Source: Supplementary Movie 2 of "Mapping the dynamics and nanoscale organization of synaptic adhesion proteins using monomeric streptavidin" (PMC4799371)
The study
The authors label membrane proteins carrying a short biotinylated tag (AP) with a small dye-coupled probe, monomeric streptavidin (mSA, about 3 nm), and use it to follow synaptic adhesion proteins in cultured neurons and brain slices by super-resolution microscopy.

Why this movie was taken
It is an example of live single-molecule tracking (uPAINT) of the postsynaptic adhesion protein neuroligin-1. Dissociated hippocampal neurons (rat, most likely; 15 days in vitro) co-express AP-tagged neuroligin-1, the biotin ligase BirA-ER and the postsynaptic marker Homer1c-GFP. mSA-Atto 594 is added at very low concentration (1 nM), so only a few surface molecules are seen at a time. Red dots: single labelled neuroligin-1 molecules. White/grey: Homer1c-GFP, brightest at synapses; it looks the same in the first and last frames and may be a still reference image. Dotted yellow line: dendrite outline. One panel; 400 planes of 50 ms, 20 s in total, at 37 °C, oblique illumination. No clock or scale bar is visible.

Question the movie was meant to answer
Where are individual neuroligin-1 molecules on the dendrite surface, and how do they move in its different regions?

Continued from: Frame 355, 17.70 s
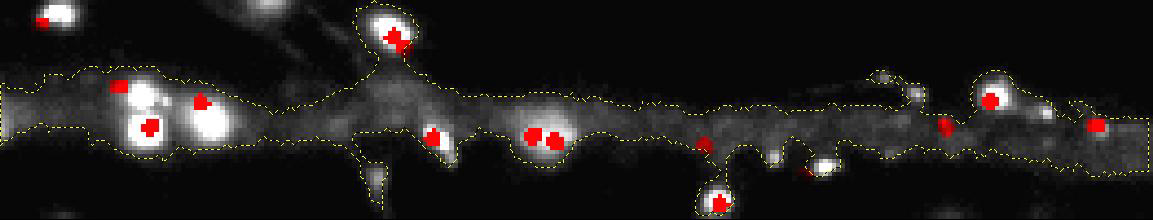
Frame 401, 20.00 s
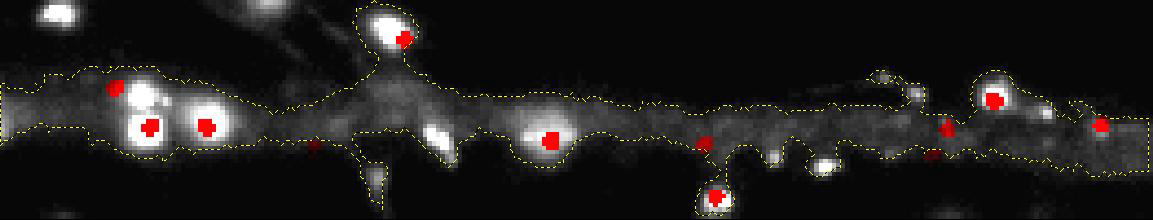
Neuroligin-1 can occupy more than one part of the same synapse. In the close-up, the elongated Homer1c cluster carries two molecules along its familiar border at 18.10 s and one at 18.45 s. A molecule then lies at the opposite, shaft-facing side at 18.85 s, and the inner edge is occupied at 18.90 s. From 18.95 s the cluster is empty except for the shaft-facing side at 19.20 and 19.60 s, its longest loss in the movie. One molecule crossing the density or separate blinking molecules would both fit, so my single lasting border site was too simple.

The upper paired cluster's outer edge and core are both occupied at 18.45 s, again implying two positions, while the lower paired molecule stays fixed. The neighbouring bright core empties and refills.

The molecule at the spine-neck base recurs in most exposures, and one on the distal shaft holds its place almost without a break. Another dim distal-shaft position is revisited repeatedly until 19.50 s, whereas most other shaft detections are brief. The movie therefore ends with lasting confinement at most synapses and at a few extrasynaptic sites, amid shaft turnover. The outlying synapse stays empty from 18.05 s, through bleaching, a long dark state or departure.

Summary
Neuroligin-1 moves laterally in the dendritic membrane and slows where partners hold it; from other work, these are PSD-95 inside and presynaptic neurexin across the cleft, with the inner scaffold probably needed for long residence [PMC9083120]. Because mSA labels sparsely from outside, each detection reports one surface molecule. From 0.00 s most detections lay on or beside Homer1c. By 2.50 s two behaviours were apparent: molecules in the spine heads and lower paired cluster barely shifted, while most shaft detections were brief. The main spine heads and lower paired cluster were still occupied at 20.00 s, although successive molecules could replace one another unnoticed. Other synapses were less steady. The bright cluster beside the pair emptied and refilled, and the elongated cluster was occupied almost continuously for 12 s, then with repeated short gaps, and was mostly empty from 18.95 s. Some shaft molecules drifted slowly or stayed in place, notably beside one spine neck from about 9 s and on the distal shaft from 17.55 s. Many gaps ended with a return to the same place, as blinking would produce. Blinking, bleaching and fresh probe binding can mimic exchange, and no synaptic entry was resolved.

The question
The movie answers this partly. It shows location well: about three fifths of all detections lie on bright Homer1c, which covers roughly a fifth of the visible neuronal area, and the rest are spread along the shaft. Mobility differs by region: when nearest detections are linked, the mean squared displacement over 0.15 s is about three times larger off bright Homer1c than on it, and many shaft detections vanish within a few exposures (4.00 to 4.35 s, 10.30 to 10.80 s). The division is not absolute, since some shaft molecules are confined and some synaptic ones shift. Published tracking likewise finds a fast population near 0.15 µm²/s, a confined one near 0.006 µm²/s and an immobile fraction [PMC9083120]. At the fast rate a molecule moves only about 0.17 µm per exposure, so detections much farther apart are probably different molecules. Reliable diffusion coefficients, residence times and exchange rates cannot be read from this short movie without validated tracks. It also cannot identify which partner causes trapping.

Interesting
First, neuroligin-1 recurs at one spine-neck base in more than a third of exposures (first at 8.80 s, without a break from 14.00 to 15.20 s), without visible entry into the occupied head. Other shaft places are also held or revisited (2.00 to 5.50 s; 13.65 to 15.30 s; 17.55 to 20.00 s). An endocytic site, a small scaffold, an axonal contact or a non-specifically stuck probe could explain this. I am fairly sure of the recurrence, but not of its cause. Labelling clathrin, PSD-95 and axons, and deleting neuroligin-1's PDZ-binding motif, would test this.

Second, the upper paired cluster holds molecules at its core and outer edge, with several present together at 13.05 s. In Supplementary Movie 6, which shows the same dendrite and neuroligin-1 recording with tagged neurexin-1β, neurexin sits at this core in nearly every exposure but is not seen at the outer edge. The core may therefore be apposed to neurexin and the edge perisynaptic, although untagged neurexin is invisible. The bright cluster beside the pair also has neurexin almost throughout yet holds neuroligin-1 only intermittently, so apposed neurexin does not guarantee lasting detection. Dense tracking with super-resolved PSD-95 would help; dense imaging elsewhere found that neuroligin-1 fills the density without sub-domains [PMC9083120].

Third, two short protrusions on the distal half of the shaft, one with bright Homer1c, carry no neuroligin-1 detection in the middle of the head in any of the 401 exposures, although a molecule lingers at the base of the bright one (9.45 to 10.10 s). Tagged neurexin is seen at both in Movie 6, so lack of a neurexin-bearing partner is an unlikely reason. They may have little surface neuroligin-1, but sparse labelling could suffice. Saturating mSA and longer recordings would decide.

